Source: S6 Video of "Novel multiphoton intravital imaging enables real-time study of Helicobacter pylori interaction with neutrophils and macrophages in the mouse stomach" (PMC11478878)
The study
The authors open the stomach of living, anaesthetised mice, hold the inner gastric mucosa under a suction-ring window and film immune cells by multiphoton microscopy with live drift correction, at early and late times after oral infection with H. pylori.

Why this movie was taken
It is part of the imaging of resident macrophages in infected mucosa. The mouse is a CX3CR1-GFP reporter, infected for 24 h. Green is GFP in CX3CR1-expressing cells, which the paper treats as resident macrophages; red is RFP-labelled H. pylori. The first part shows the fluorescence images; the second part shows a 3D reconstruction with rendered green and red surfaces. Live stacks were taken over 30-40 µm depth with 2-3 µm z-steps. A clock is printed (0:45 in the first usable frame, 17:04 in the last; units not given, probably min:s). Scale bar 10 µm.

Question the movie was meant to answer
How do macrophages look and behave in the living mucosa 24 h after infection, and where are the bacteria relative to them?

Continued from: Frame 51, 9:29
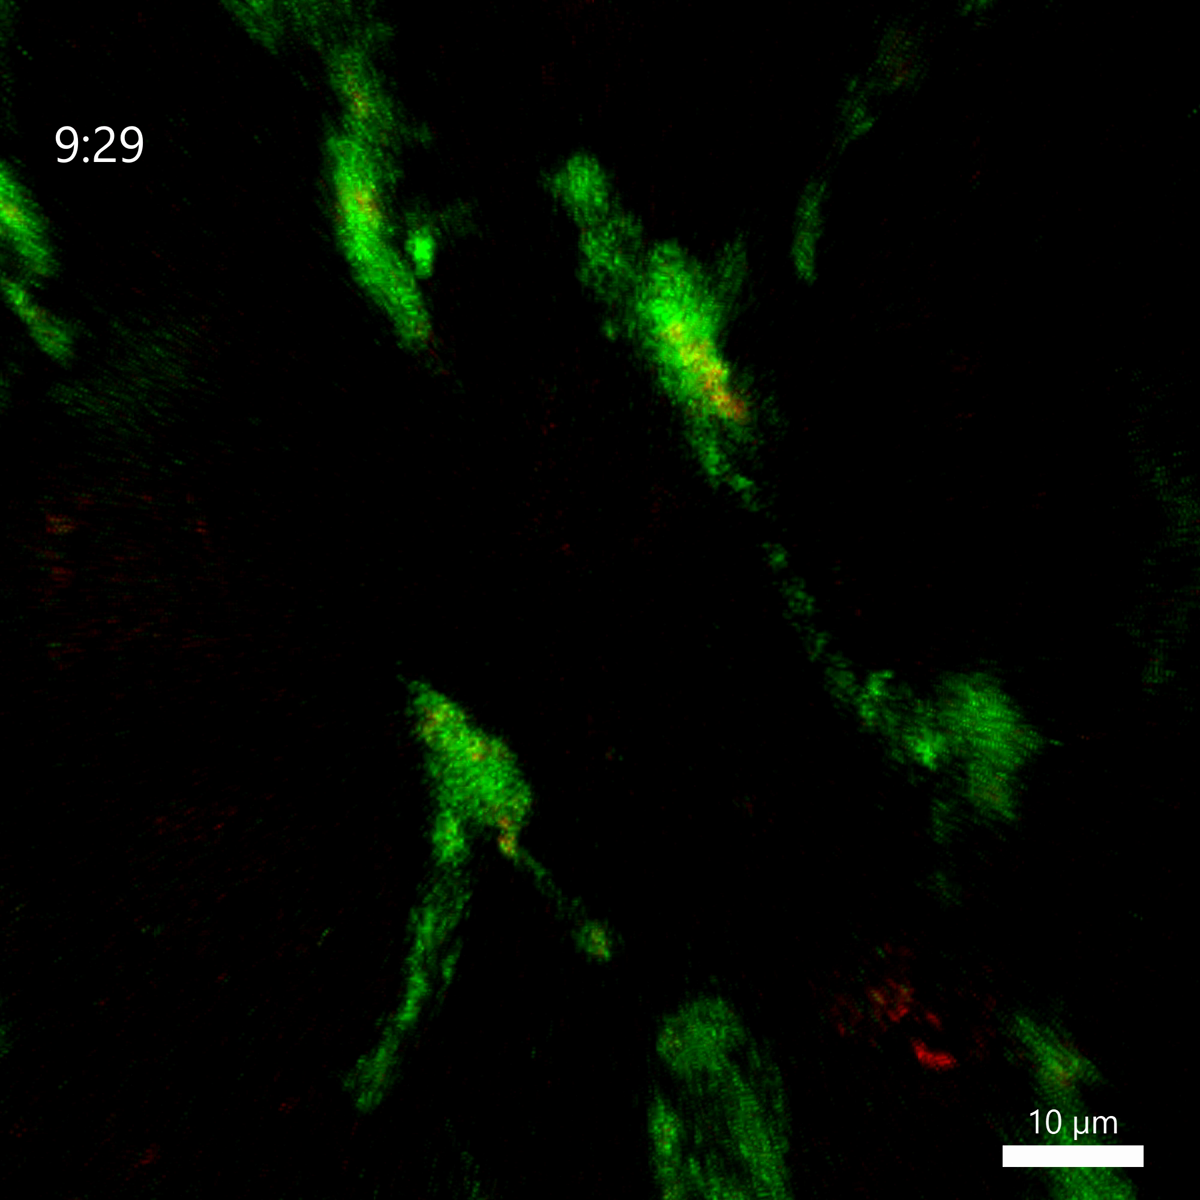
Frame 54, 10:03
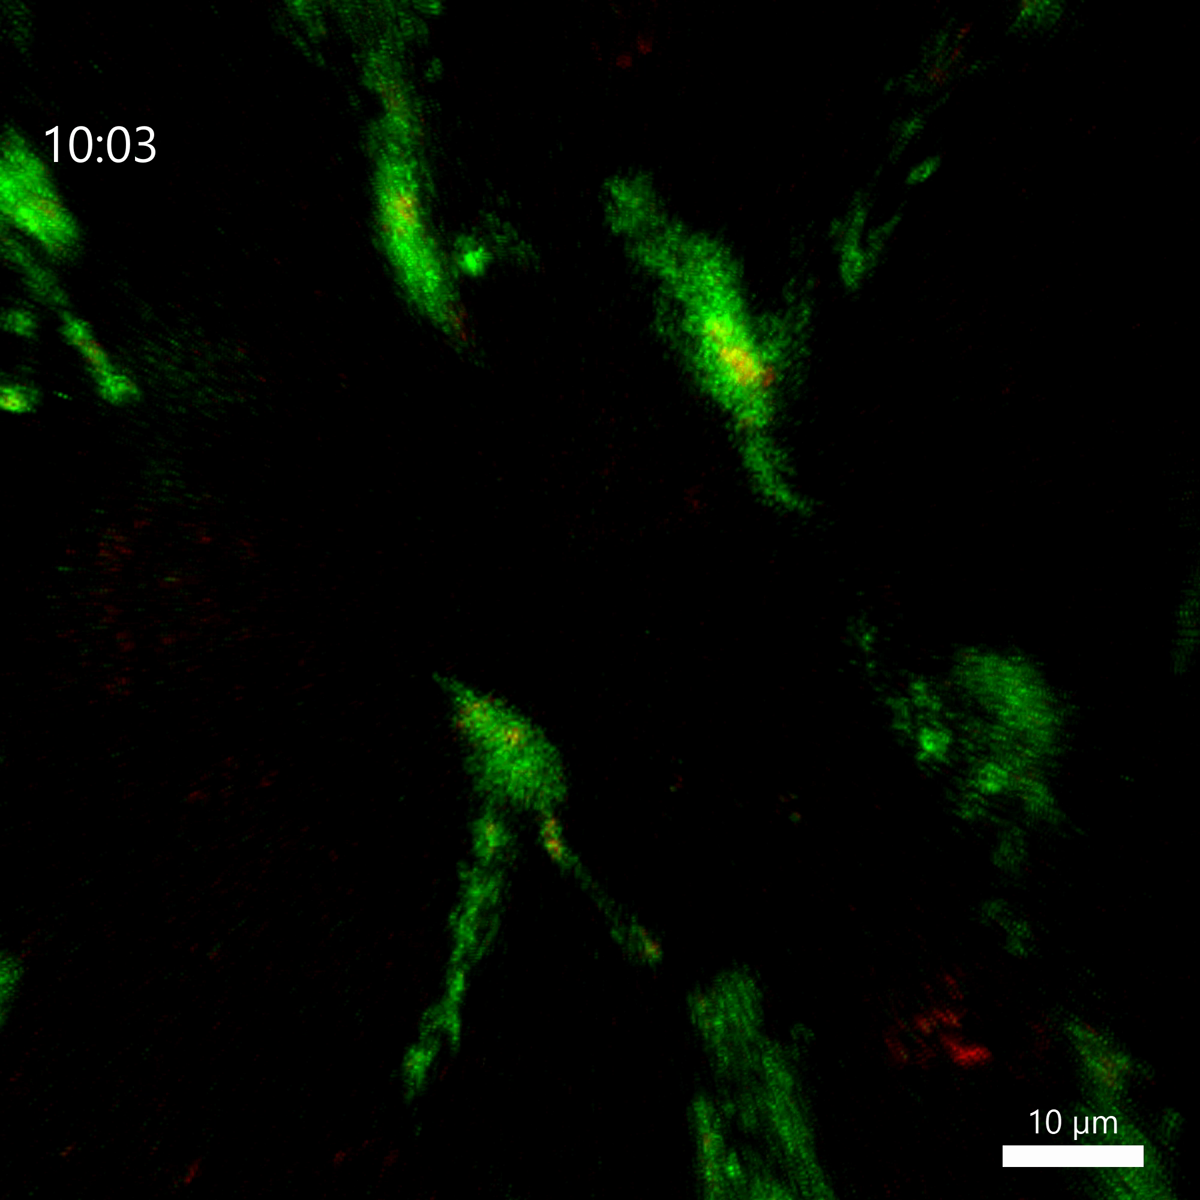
The macrophages remain anchored, and the back-and-forth pattern proposed earlier has held for another turn. In one image update, most bodies move together by about 2–3 µm. As the gap between the two-pronged cell's short arm and its neighbour narrows from about 6 to 3 µm, the strongest RFP-channel overlap again lies nearer its macrophage's body centre. This strengthens the case for tissue moving through the imaged depth over vesicle transport.

The Y-shaped cell's side branch breaks down to a few fragments while faint pieces of its lower tail appear farther out. Loss and gain in the same cell also fit refocusing, so the recent 17 µm strand was probably not new growth toward its neighbour. The gland-edge macrophage's bright side knob persists but is rounder, still compatible with partial retraction.

The RFP object now looks joined to adjacent fragments, favouring a small cluster over a lone bacterium, though debris remains possible. It stays about 6 µm from the nearest macrophage, with no visible capture.

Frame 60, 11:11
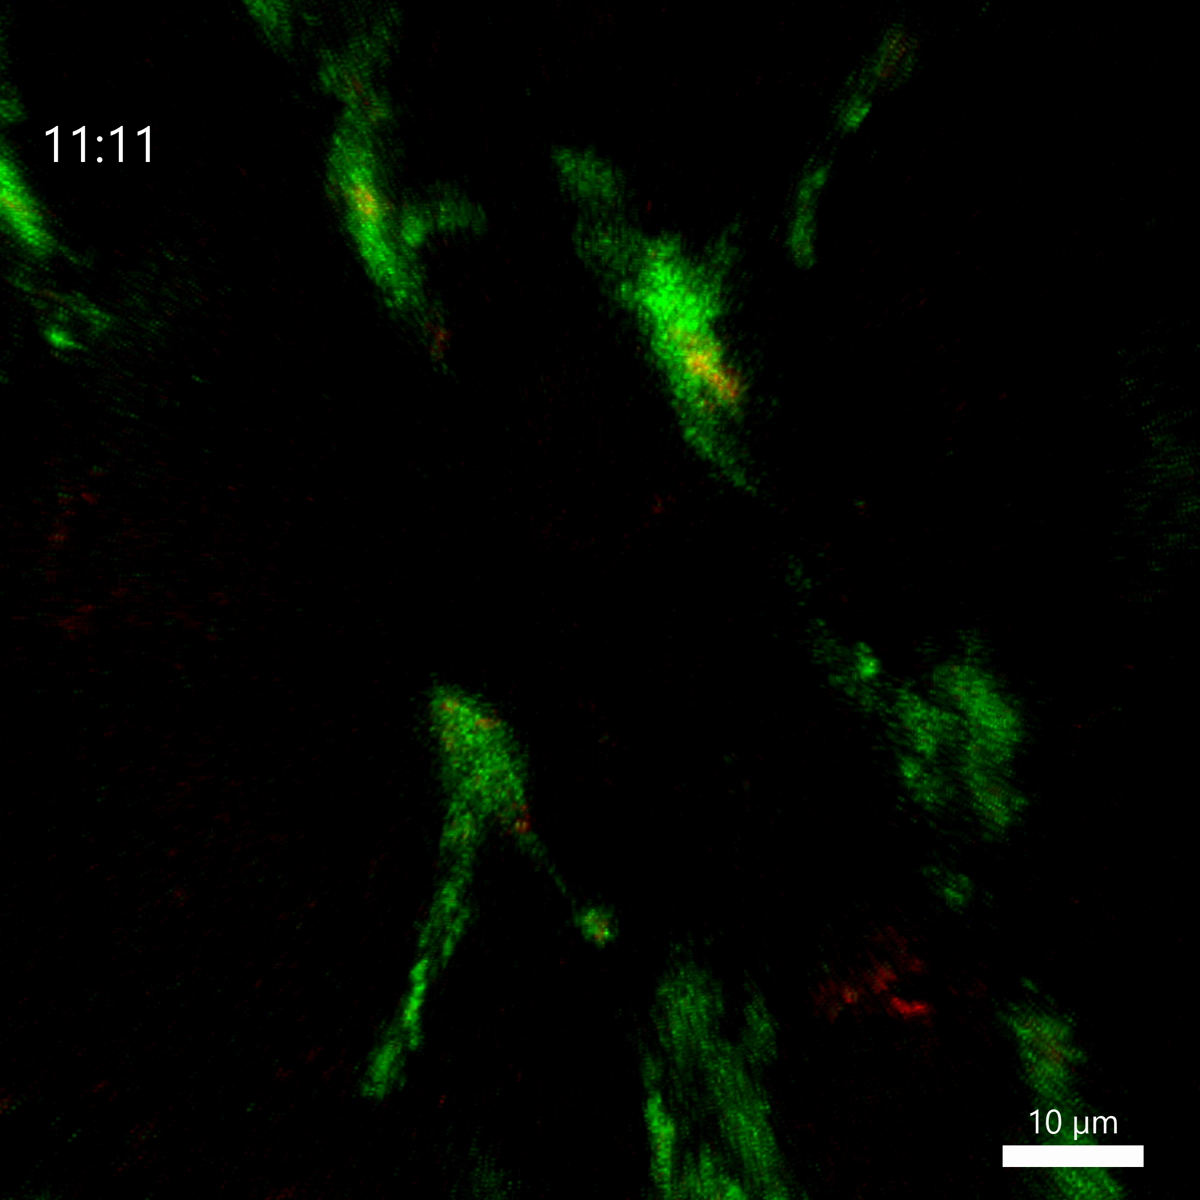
The macrophages stay anchored, and the gland-edge macrophage regains its side branch, so I withdraw the earlier suggestion of partial retraction. Its isolated bright knob becomes a strand about 5 µm long by 10:37 and remains one at 11:11. Regrowth is possible, but a branch returning to the imaged depth is likelier, because the Y-shaped cell's side branch also fills in.

Most bodies move together by about 2–4 µm over two image updates. The two-pronged cell dims to about 60% at 10:37 and then mostly recovers, while the macrophage with the strongest RFP-channel overlap barely changes. Such a reversible, local drop fits tissue tilting out of the imaged depth, not bleaching. The dimming cell's short arm fades with it, then reappears as a thin strand with a bulb, about 5 µm from its neighbour. The RFP-channel overlap lies toward its macrophage's edge in both images, so the tissue movement does not alternate regularly with each update.

The RFP cluster moves roughly 5 µm, broadly with the tissue. Its faint margin now lies about 3 µm from the macrophage on its other side, but neither flanking cell visibly engages it. A small RFP-channel patch at the gland-edge macrophage's tip persists from the first images, so it is not a new capture.

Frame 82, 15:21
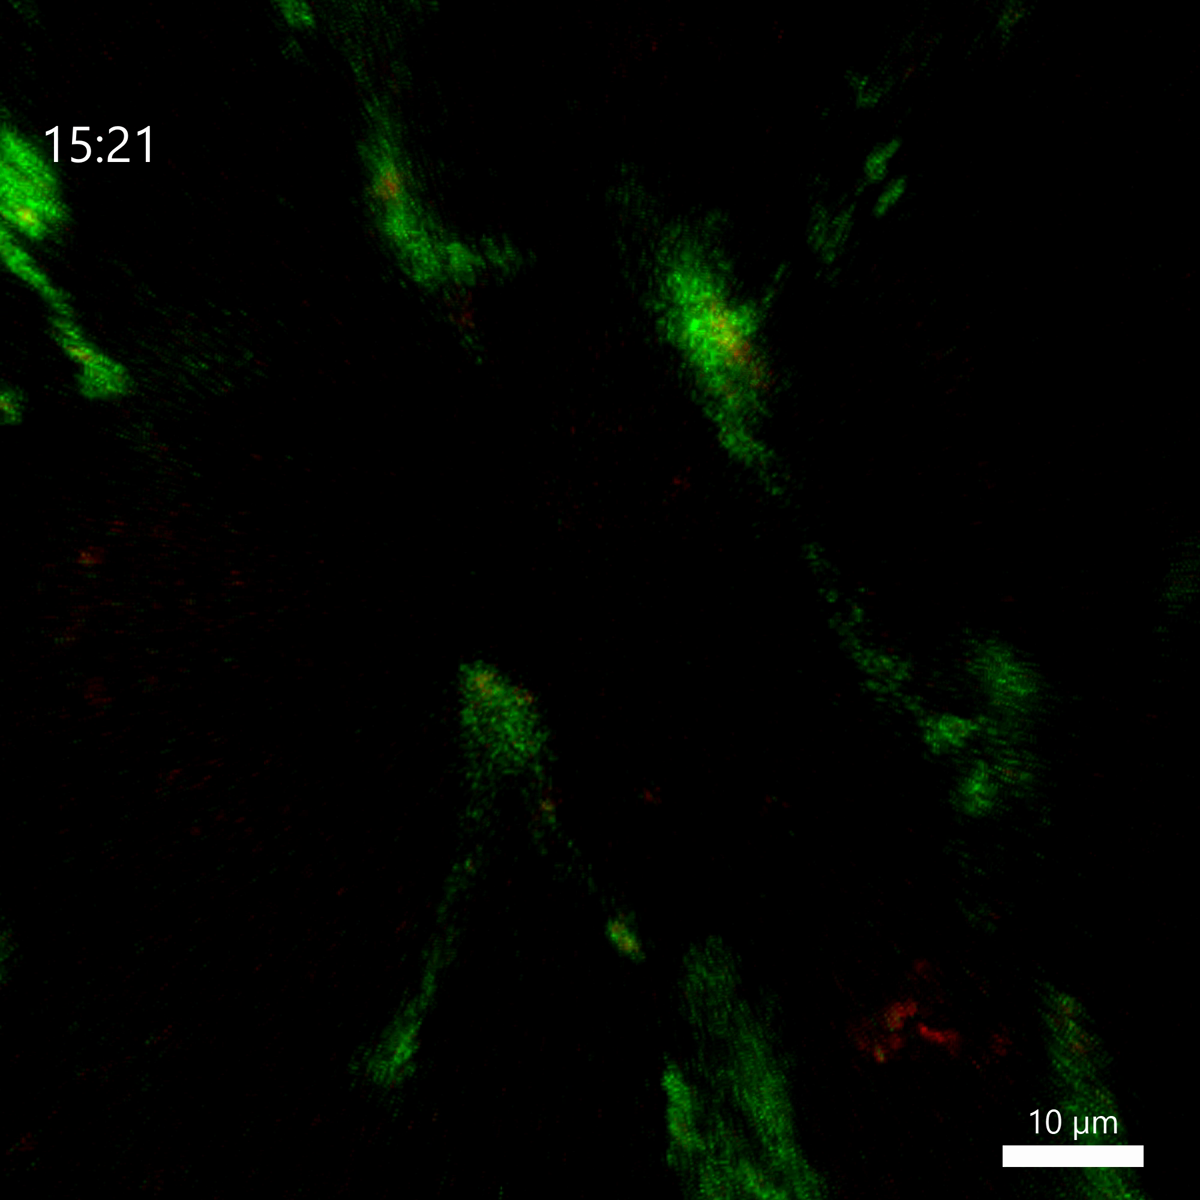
The macrophages remain resident and branched after about four more minutes: their bodies jitter between updates, yet end only about 2–3 µm from where they began, with the layout preserved. None migrates.

Their brightness now changes unevenly. GFP in the two-pronged cell falls to about half, while a macrophage at the field's edge brightens by about 70%. Bleaching would dim all of them, so the tissue has probably tilted or shifted in depth. The upper extension of the macrophage with the strongest RFP-channel overlap fades from 13:05 and remains faint as that whole cell dims, while the Y-shaped cell's side branch fills in, again spanning about 16 µm and stopping about 5 µm short of that macrophage's tail. Retraction and growth are possible, but opposite changes in neighbouring cells fit this slow depth shift on top of the faster jitter.

The two-pronged cell's short arm keeps its terminal bulb even when its shaft fades, so the bulb is probably a real swelling. Weak RFP-channel signal overlaps it; ingested bacterial material, autofluorescence or bleed-through could explain this.

The RFP cluster repeatedly spreads and condenses but persists between its flanking macrophages, without visible engulfment.

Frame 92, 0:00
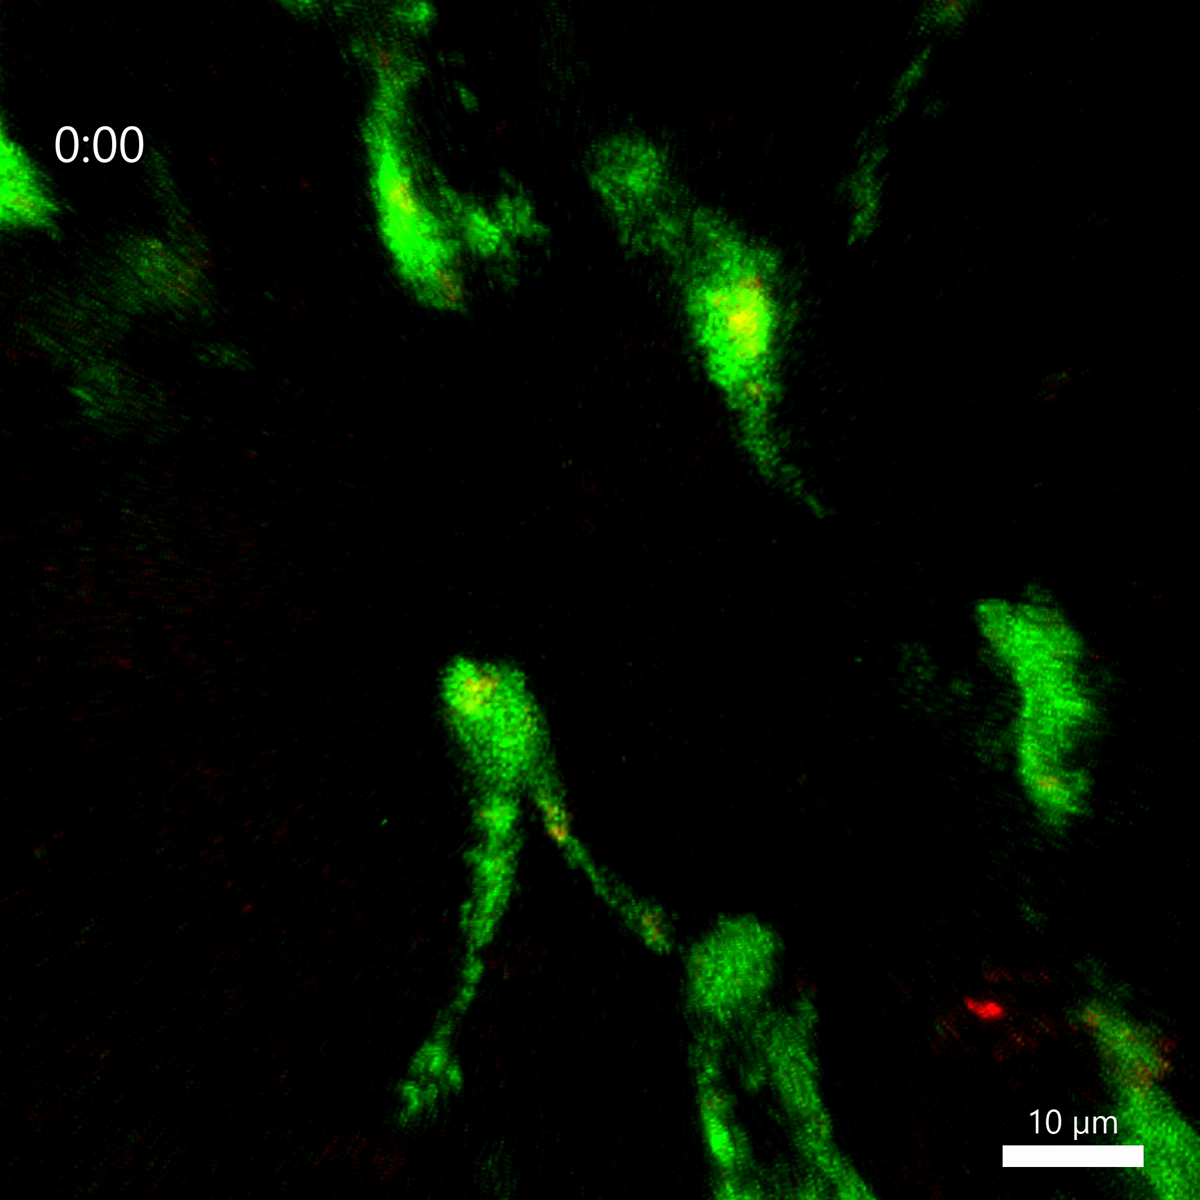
The macrophages finish the recording resident and anchored. Up to the last new fluorescence image at 16:30 their bodies still shift together by about 3–4 µm and dim or recover. The clock then returns to 0:00, replaying the same layout from the start, so the sudden brightening is not a cellular response.

Against this starting view, the cells have kept their sites for about 17 minutes. GFP has fallen to about a third across the field, and the RFP-channel signal in the macrophages falls by nearly the same factor. Bleaching and depth drift probably both contribute, since GFP normally lasts for hours and cells dim unequally. The macrophage with the strongest RFP-channel overlap starts with its upper extension, and the Y-shaped cell as a compact body with only faint branch fragments. Opposite net changes still favour depth drift, though slow remodelling remains possible.

RFP-channel signal already lies in several macrophage bodies and along the two-pronged cell's short arm, so any uptake there came before filming. That arm's tip is less bulbous at the start, weakening my claim of a real swelling. The free RFP object already has faint neighbours, so the later cluster need not be its breakup.

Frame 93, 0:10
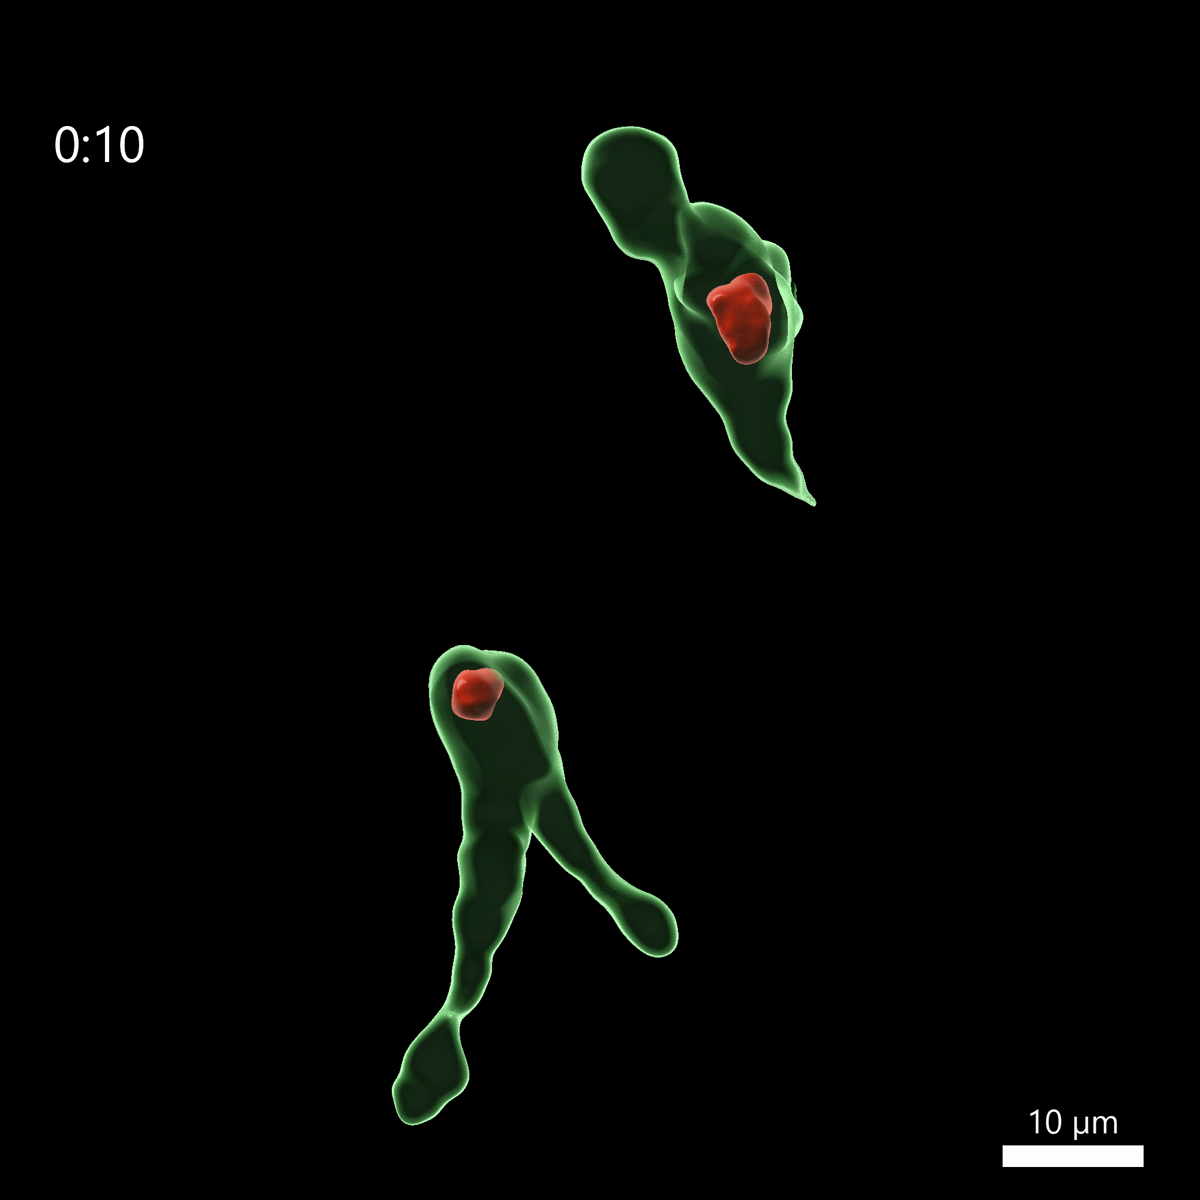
The macrophages have not changed; the authors have reconstructed the starting state in 3D, keeping two cells and leaving out the others and the free RFP cluster. In this view, the macrophage with the strongest RFP-channel overlap encloses an RFP surface about 5–6 µm across, and the two-pronged cell holds one of about 3–4 µm near the rounded end of its body. This supports intracellular material already present when filming began, although one viewing angle cannot prove full enclosure.

Each surface is much wider than one typical *H. pylori*, which in culture measures about 2.3 by 0.7 µm (PMC10058440), so it could represent several bacteria in phagosomes, blurred bacterial debris or clustered autofluorescent lysosomes. Simple GFP bleed-through looks less likely, because at 0:00 similarly bright macrophages have several times less RFP-channel signal for the same GFP.

The upper extension joins its macrophage's body in the model, supporting a single cell about 30 µm long. The bulbous arm ends may partly reflect surface smoothing.

